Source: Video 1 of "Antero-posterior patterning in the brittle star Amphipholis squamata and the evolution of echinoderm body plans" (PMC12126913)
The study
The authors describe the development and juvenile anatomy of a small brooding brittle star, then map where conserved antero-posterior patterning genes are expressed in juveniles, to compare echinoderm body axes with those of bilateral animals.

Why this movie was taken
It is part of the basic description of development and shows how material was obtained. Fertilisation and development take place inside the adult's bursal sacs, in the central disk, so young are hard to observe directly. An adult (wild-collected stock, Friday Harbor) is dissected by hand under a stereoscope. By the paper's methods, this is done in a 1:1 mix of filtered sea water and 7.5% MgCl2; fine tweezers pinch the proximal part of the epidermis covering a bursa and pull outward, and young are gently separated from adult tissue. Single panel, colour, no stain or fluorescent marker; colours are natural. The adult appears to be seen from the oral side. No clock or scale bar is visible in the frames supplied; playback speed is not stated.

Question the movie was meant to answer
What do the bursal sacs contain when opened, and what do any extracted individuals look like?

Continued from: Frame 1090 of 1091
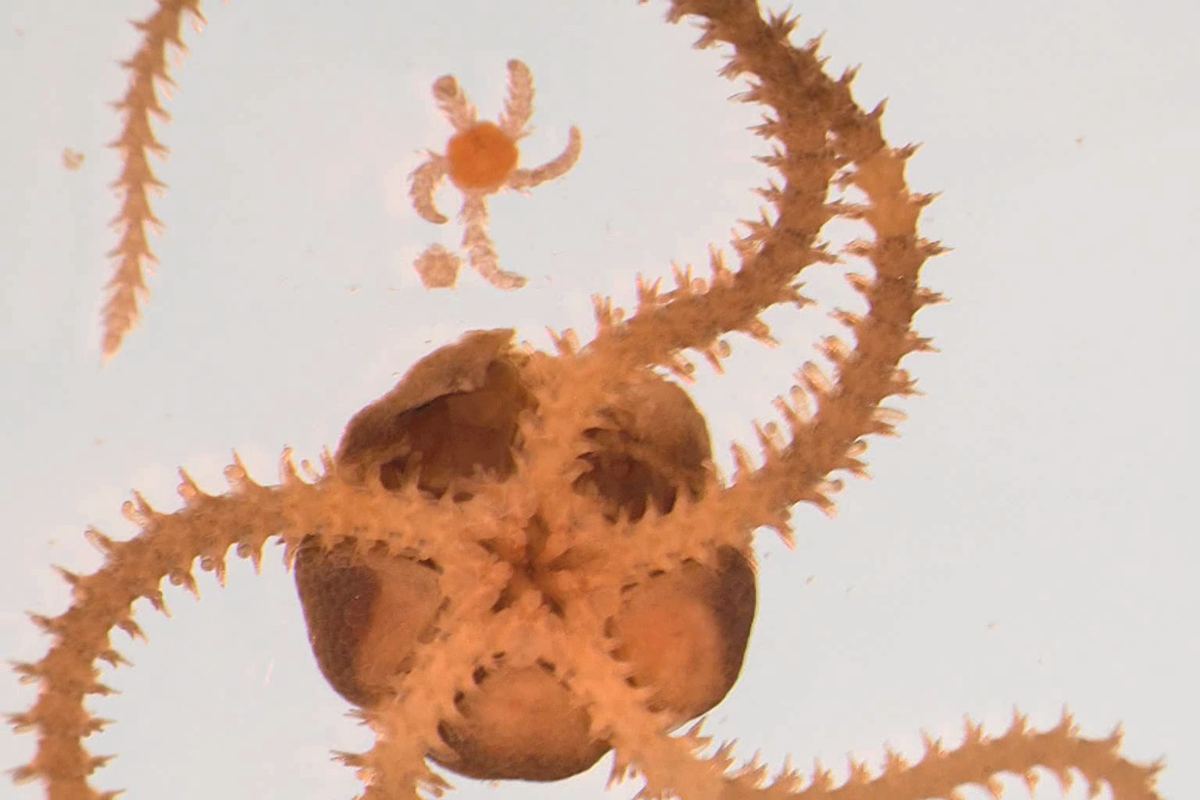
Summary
*Amphipholis squamata* broods its young in bursae, thin in-pocketings beside the arm bases that, in brittle stars, also exchange gas with sea water. No clock is shown, so times are frame numbers. At frame 1 one interradius already looks opened and four are closed. The tweezers pinch a neighbouring wall by frame 190, and it probably tears around frame 196. By 217 the wall is a hinged flap over a rounded orange mass. Around 261 to 301 a curled, spiny, segmented arm beside that mass identifies a folded juvenile. By 487 it has slid to the margin, and a small, star-shaped second young has come out beside it (from about 447).

The juvenile resists repeated tugs from 643 to 790, with arms trailing into the cavity; by about 679 one of these already ends freely. Its disk is clear by 928, when one arm still runs to the rim. That arm releases only when the tweezers lift beside its tip (about 991), so an arm snag is likelier than a tissue attachment. Parent and young show no evident escape response and neither visibly loses an arm, consistent with magnesium relaxation.

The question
The movie answers it partly. One opened interradius held two young of different stages. The larger (625, 688, 1066, 1090) is a brooded juvenile with a round orange disk about a sixth of the adult's width and five pale, spiny, segmented arms, measured at about 0.8 to 1.6 disk widths, some of them tilted or curled. The smaller (487, 893, 1066, 1090) is pale and five-pointed, about a tenth of the adult's width, with arms barely begun; it is very probably a younger sibling. The larger already has the adult's five-rayed plan, with much shorter arms.

The movie does not show what bursae hold in general. Each interradius typically has two, and which was opened is unclear. The neighbouring interradius shows no recognisable young, but was opened before filming, and three domes stay closed. Recesses may hide more young.

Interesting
1. One interradius held two stages. Other work reports that a bursa receives one egg at a time and that young of various sizes occur together in one adult [PMC11304335], so the two probably come from separate eggs laid at different times, either in one bursa or in the two neighbouring ones. I am confident that the small body is a young animal, but not that they shared a chamber. Micro-CT of intact, fixed broods would show who lies where, and genotyping would test for selfing or clonality.

2. Strong orange colour is confined to the juvenile's disk (763, 1090), while its arms and the younger sibling are pale. Gut contents or pigment acquired during brooding could explain this better than yolk, and nutritive material has been found in a brooded juvenile's gut in this species [PMC11659680]. The pattern is clear; its cause is a guess. Sectioning staged young, pigment analysis and feeding labelled food to parents would help.

3. The juvenile stayed lodged through repeated tugs, then came free with five arms once the last arm's tip was lifted away. Spiny, segmented arms may help hold advanced young inside the bursa until they crawl out. I am fairly sure an arm was involved at the end, but unsure of any function, since tweezers, loose lining and a torn wall could create the snag. Scans of undisturbed broods would show how arms and bursal wall meet.

